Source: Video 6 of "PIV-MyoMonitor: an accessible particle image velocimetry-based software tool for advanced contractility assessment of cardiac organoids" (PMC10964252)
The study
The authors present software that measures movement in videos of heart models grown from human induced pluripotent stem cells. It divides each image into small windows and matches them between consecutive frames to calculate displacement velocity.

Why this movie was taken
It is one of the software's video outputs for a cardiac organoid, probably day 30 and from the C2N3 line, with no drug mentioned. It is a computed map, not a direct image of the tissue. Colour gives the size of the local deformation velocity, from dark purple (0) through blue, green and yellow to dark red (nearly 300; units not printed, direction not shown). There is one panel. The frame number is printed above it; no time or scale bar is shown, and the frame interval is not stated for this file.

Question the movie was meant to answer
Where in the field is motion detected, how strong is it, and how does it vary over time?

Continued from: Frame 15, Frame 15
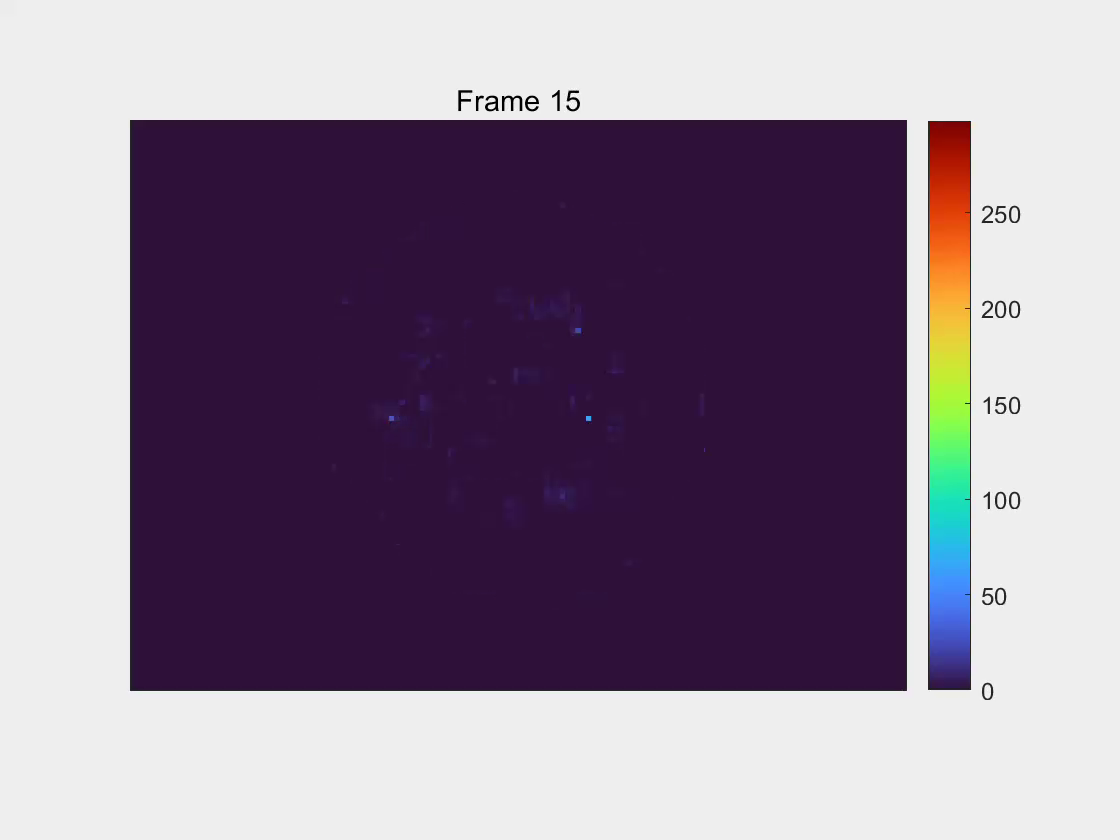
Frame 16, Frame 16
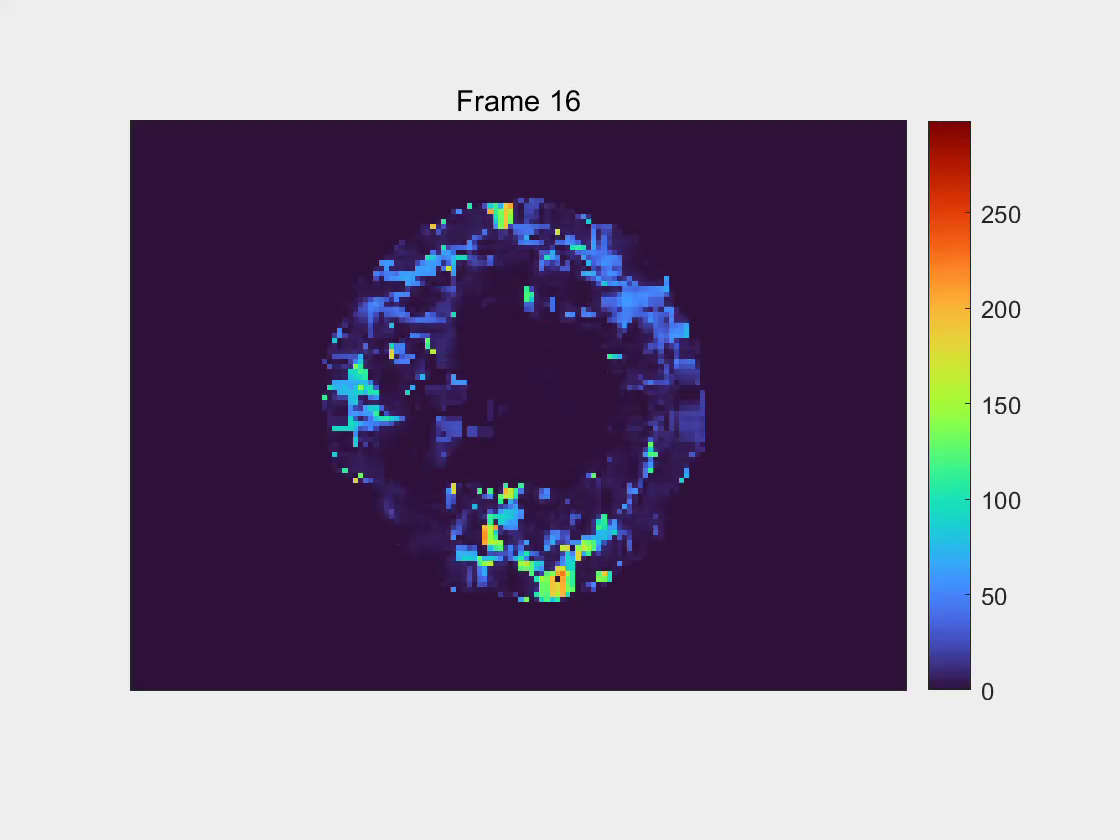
The organoid is moving again and recoiling as its myocytes relax, as in frame 6; its bright-field outline covers about four fifths of the way back to rest. The upper-right shoulder moves at only about 40 to 70 units, far below the windows above 200 before the stop, while the bottom is among the fastest tissue, at roughly 100 to 220. The bottom had been carried about half as far again from rest as the shoulder, and each recovers a similar fraction of its distance, so both can be relaxing on the same schedule.

The shoulder's slow return also needs no error in its earlier peaks. Its outline travelled one way in the first step of this beat and another way in the second, about 3% of the radius each time, yet ended only about 2% from where it started. A speed map adds up the whole curved path, whereas the recoil takes a shorter way home. Abrupt jumps between neighbouring windows at the bottom still call for caution.

The lower-left rim again barely registers, although its outline moves by nearly 1% of the radius, and the core gives no readable motion.

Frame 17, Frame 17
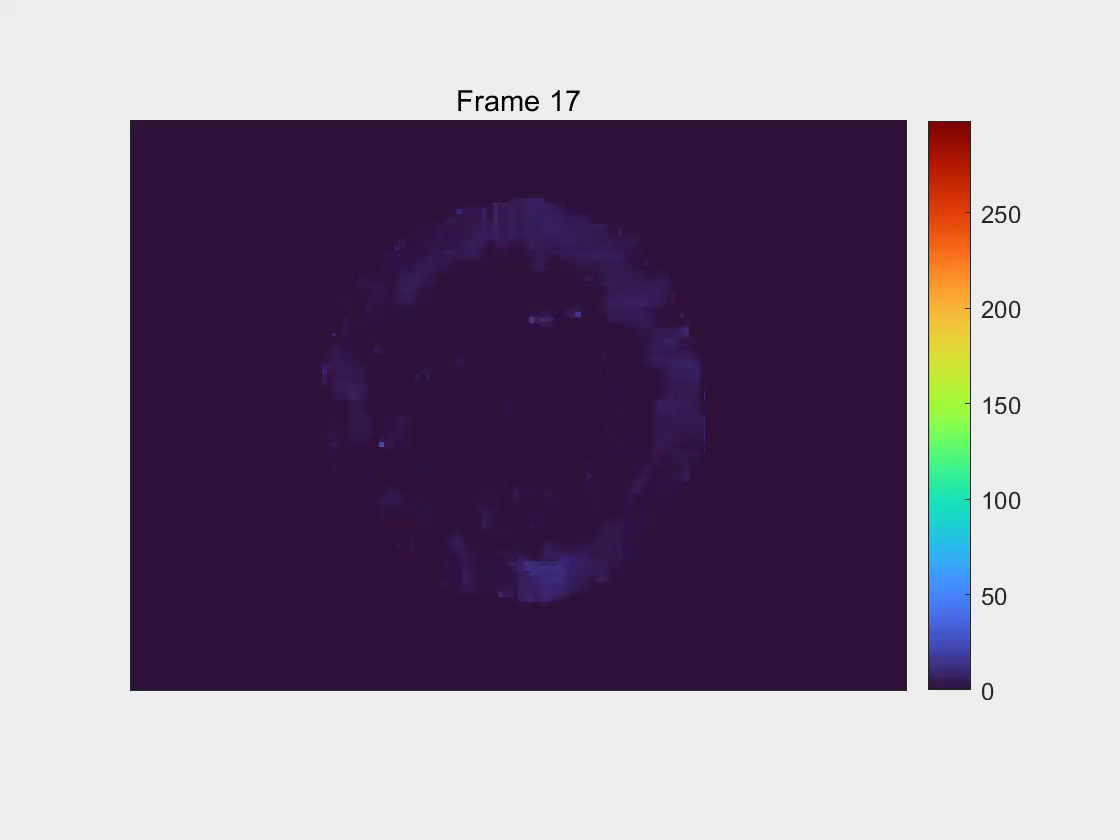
The organoid has dropped into the slow tail of its second beat, in late relaxation as the last attached myosin heads let go and the remaining elastic strain runs down. Ten frames after frame 7, the rim again shows a smooth band of about 4 to 6 units, reaching about 10 at the bottom, along the top, right side and bottom, weaker on the left and almost absent at the lower left.

Both the bottom and the upper-right shoulder have slowed roughly tenfold in one step, and in bright field their outlines now creep at nearly the same speed, about 0.2% of the radius. This similar run-down supports one shared relaxation acting on regions that had been displaced by different amounts. The same smooth tail in two beats makes it a property of the tissue and not of a single bad match.

The fast patches inward of the bottom rim have vanished while the rim keeps moving, so reliable motion is confined to the outer shell, where bright field offers texture. The core is almost black and could be contracting, passive or dying without the map showing it.

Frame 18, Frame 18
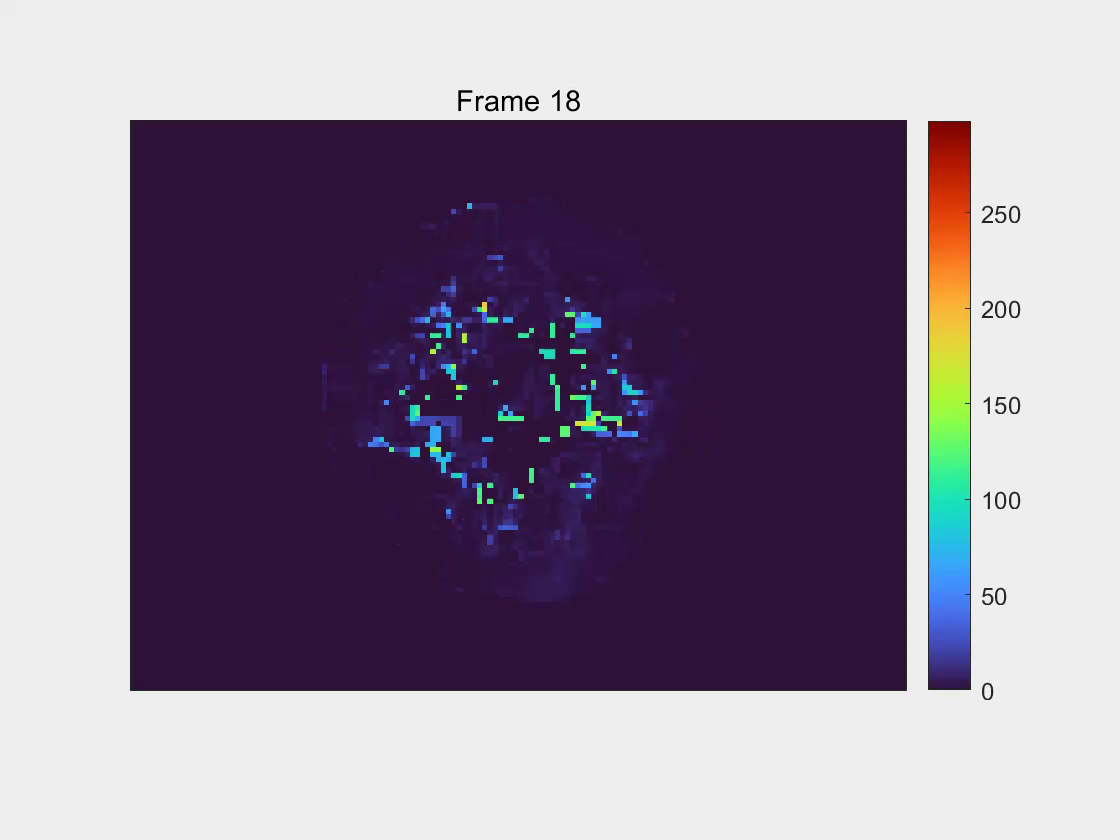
The organoid is finishing relaxation, and its outer shell has almost come to rest. The smooth rim band of frame 17 has faded to a trace, strongest at the bottom. In cardiomyocytes at this stage, calcium is typically near its resting level and sodium and calcium channels recover before the next action potential.

Scattered interior windows now read roughly 50 to 170 units, as they did at frame 9. Local, unsynchronised contractions could move deeper tissue, but coupled myocytes should drag their neighbours smoothly; here, isolated fast windows sit beside still ones, while the outline moves by only about 0.1% of the radius. Mismatching in the dark, poorly tracked interior is more likely.

This burst comes nine frames after the last, whereas the beats repeat every ten, so it falls one step earlier in the cycle. In both bursts the bright-field background around the organoid changes at the same moment, which a beating core could not cause. A periodic compression refresh of the source video therefore explains them best.

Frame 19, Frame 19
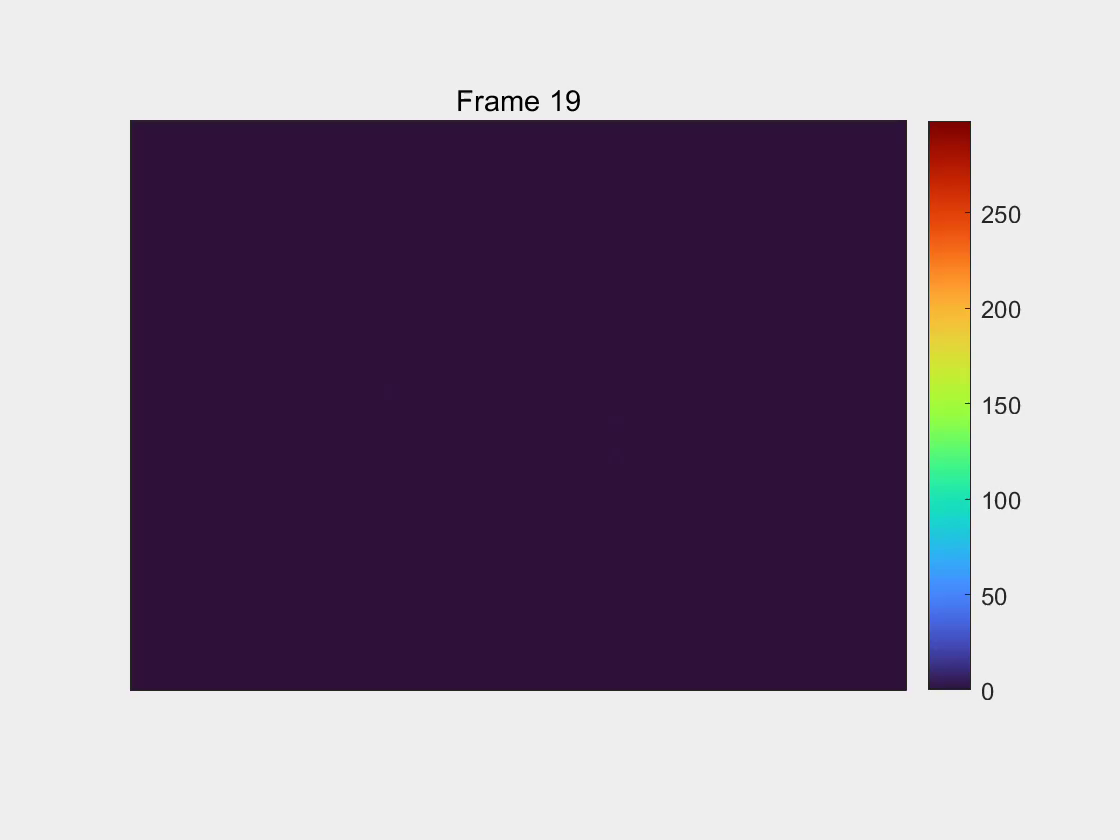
The organoid has come to rest, most likely in the quiet interval between beats, with its myocytes relaxed and calcium near its resting level. The last trace of rim motion is gone and essentially the whole field reads zero. In spontaneously active cardiomyocytes, slow depolarisation toward the next action potential would already be under way, but it produces no movement this map could register.

The interior burst of frame 18 also vanished in one step. Had deeper tissue truly shifted by that much, it should have moved back or continued moving, unless it happened to be held in place. The absence of any return motion strengthens the mismatch reading.

The zero is almost too clean, since even resting tissue usually leaves some matching noise, as in frame 1. A repeated or heavily compressed source frame could therefore be hiding slight residual recoil. If the ten-frame rhythm holds, the rim should move again near frame 23.

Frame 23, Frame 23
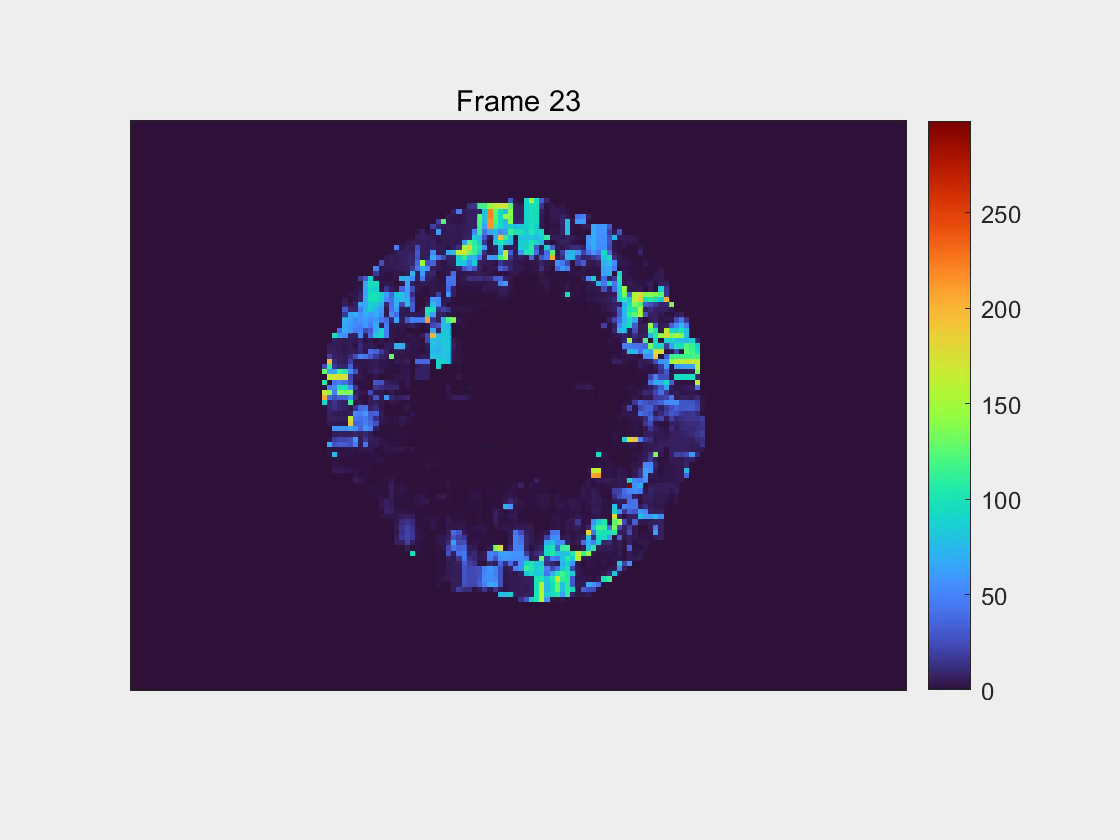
The organoid has begun its third beat on schedule, most likely with renewed contraction. It rested through frame 22, then within one step most of its rim moved at roughly 50 to 150 units, with a few doubtful windows above 200 at the top. Onsets at frames 3, 13 and 23 give two equal ten-frame intervals, as expected from a stable pacemaker-like source driving coupled tissue. The source image barely changes in the step before the second and third onsets and may be repeated there, so each start is known only to about one or two frames and smaller beat-to-beat variation would be missed. A looped video could also repeat exactly, but the interior bursts nine frames apart argue against a simple ten-frame loop.

A very faint smooth trace returned at the bottom in frames 20 and 21, perhaps the last slow recoil, although this is close to noise.

The bright-field outline shifts sideways by about 2% of its radius, almost exactly as in the first two beats. The lower-left sector again moves least, and the dark core gives no readable motion. One patch near 80 units inside the left rim lies in that dark tissue and did not appear in the earlier onsets, so it is probably a mismatch.

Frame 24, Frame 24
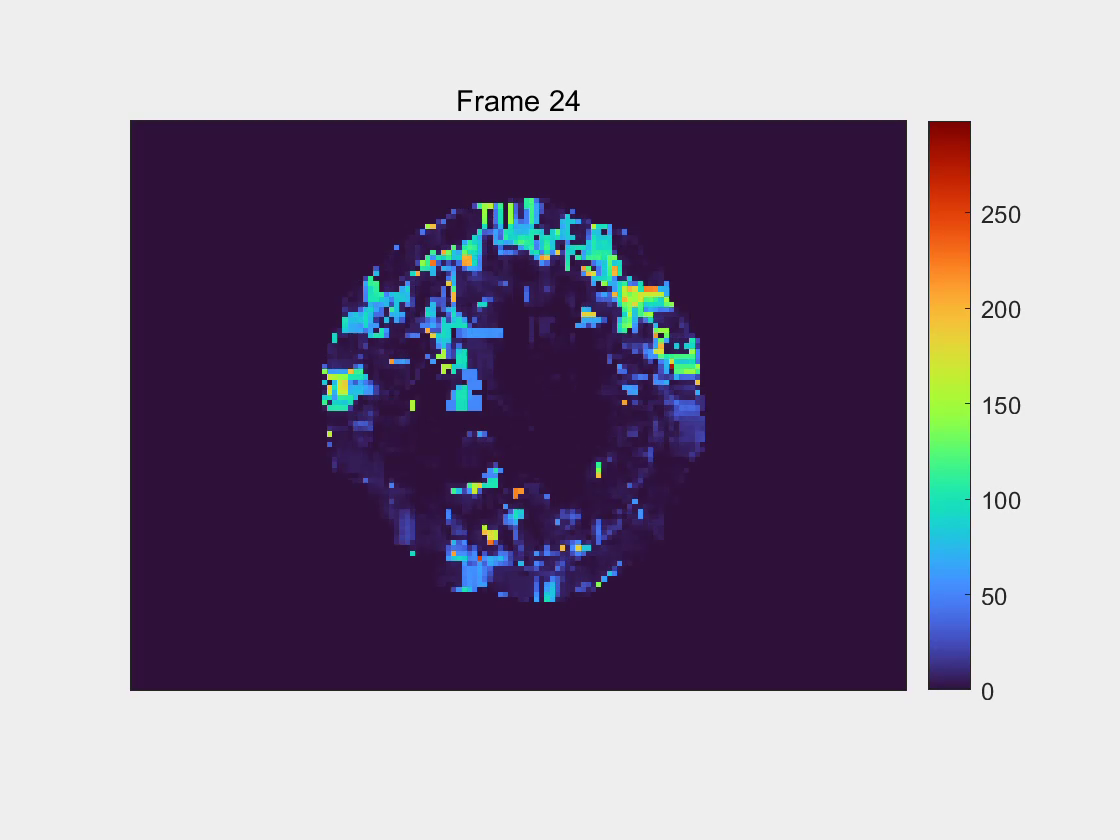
The organoid is in the second step of its third beat, most likely still contracting, and the regional sequence has repeated. The upper rim and left edge keep moving at roughly 50 to 150 units, and the upper-right shoulder gains windows near 200. The lower-right rim drops almost to zero and the bottom breaks up. The bright-field outline turns back across and upward as before, and its lower right again travels much less than its upper right. A lasting asymmetry of muscle, stiffness or support probably guides the same swing each time; recurrent tracking failure does not explain it.

A slight change in beat length should alter how much of the swing each frame step captures. The close match at frames 4, 14 and 24 therefore suggests that the rhythm drifts by only a small part of a frame, relative to the camera, over these three beats.

Inside the left rim, frame 23's single patch has become a broken chain reaching further inward, at about 50 to 100 units. Its sharp borders with still windows and its position in almost featureless dark tissue make mismatching more likely than real inward pull. The lower left shows only a faint, smooth trace, although its outline moves by about 1% of the radius.

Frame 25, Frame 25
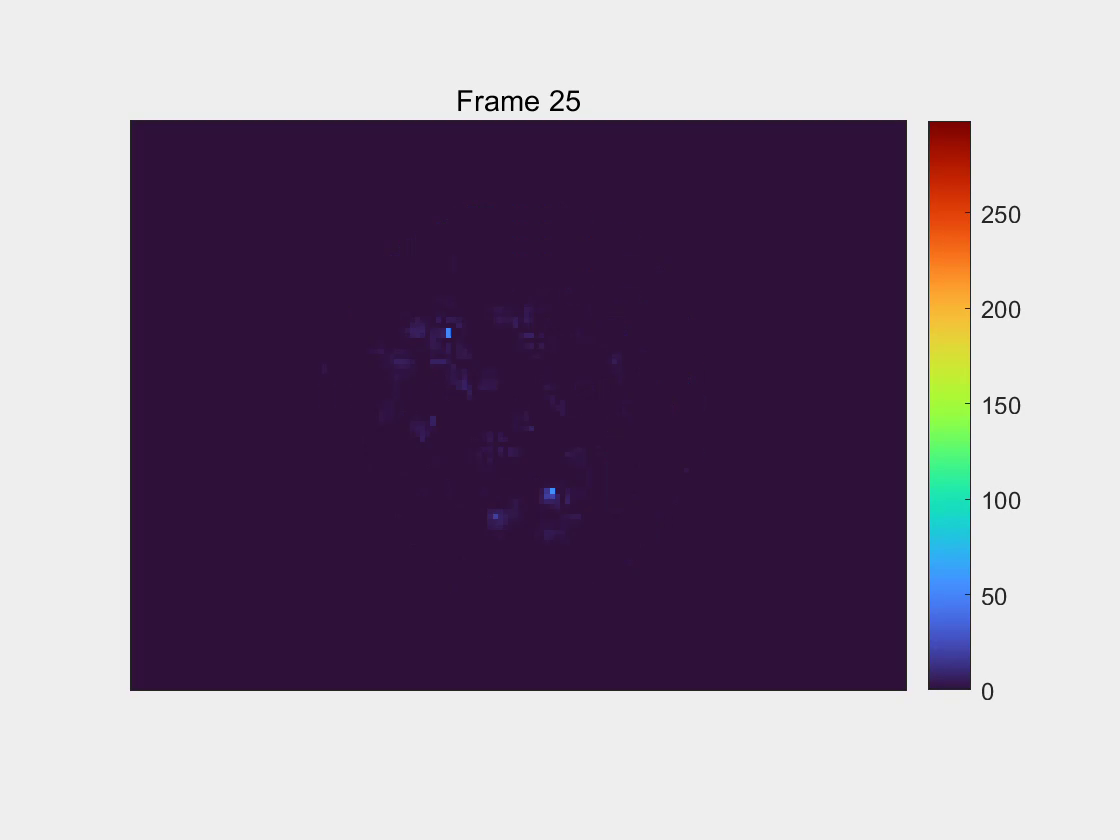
The organoid again appears to stop almost everywhere two steps into its beat. The rim falls from roughly 50 to over 200 units to near zero, as at frames 5 and 15, while the bright-field outline is unchanged all the way around and still displaced from rest by more than 1% of the radius. A repeated source frame remains the best explanation, with the myocytes probably still under tension and calcium still raised.

A beat that stays in step with the frame rate would be sampled at the same phases each time, so a real turning point would also recur here. What argues against it is the completeness of the stop: regions moving at very different speeds one step ago all read as motionless in bright field, three times over. Faint interior traces and a few windows near 20 to 60 do not contradict a repeat, since recompression can add such noise.

The outline lies somewhat closer to rest than at the two earlier stops, so this beat was either slightly smaller or sampled slightly later in its course. The broken chain inside the left rim has stopped too, but a repeated frame would silence real pull and mismatches alike.

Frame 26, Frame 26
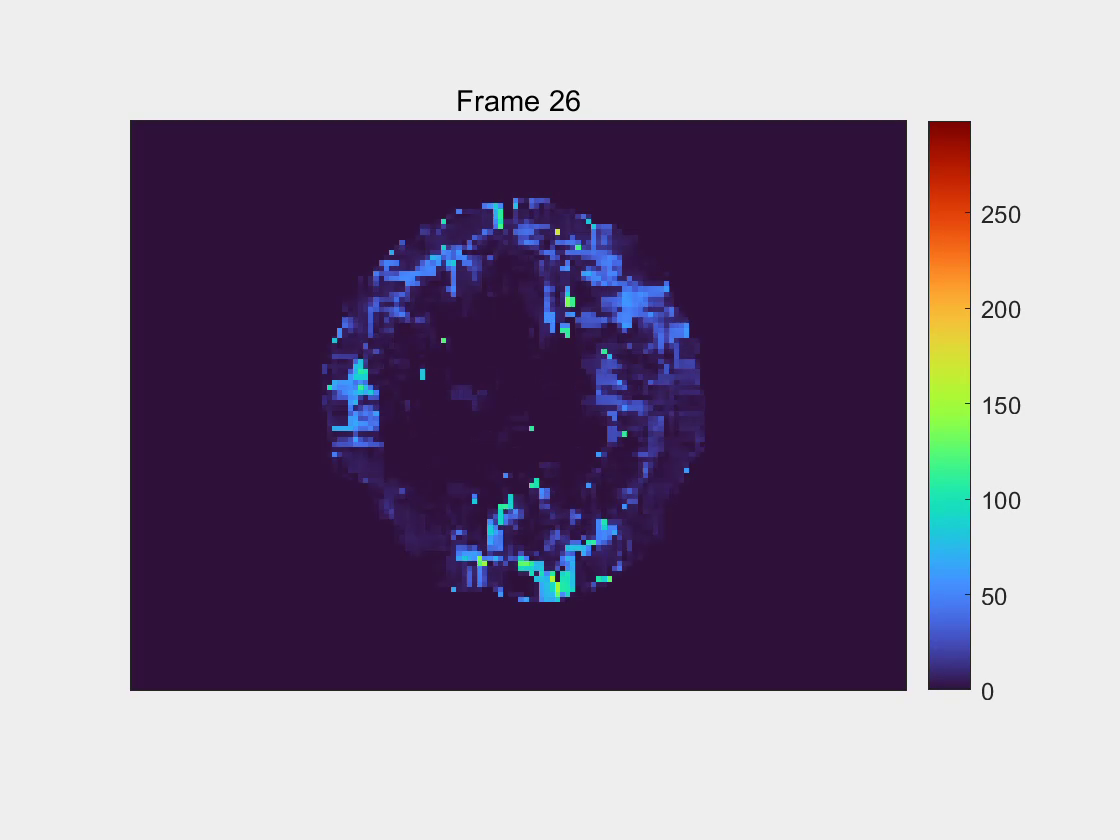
The organoid is moving again, in the recoil of its third beat, as calcium is cleared, myosin lets go and stored strain pushes the tissue back. The bright-field outline covers more than four fifths of its remaining distance to rest. The upper-right shoulder reads about 40 to 60 units, close to its recoil speed in the first two beats.

The bottom is again among the fastest tissue, but mostly at about 60 to 150, with less of the extreme speed seen at frames 6 and 16. Its outline had been carried about a fifth less far from rest than in the earlier beats, and it now moves about a fifth more slowly, so the reduction is at least partly real. The shoulder was also displaced slightly less. A smaller swing, or one sampled a little later, would explain both.

The left edge moves together at about 50 to 110, yet the tissue deeper inside it shows only lone windows. A coherent return there is missing, which favours mismatching for the earlier interior chain, although tissue this dark could move undetected. The lower-left rim keeps its faint, smooth trace, while its outline returns by nearly 1% of the radius, and the core remains unreadable.

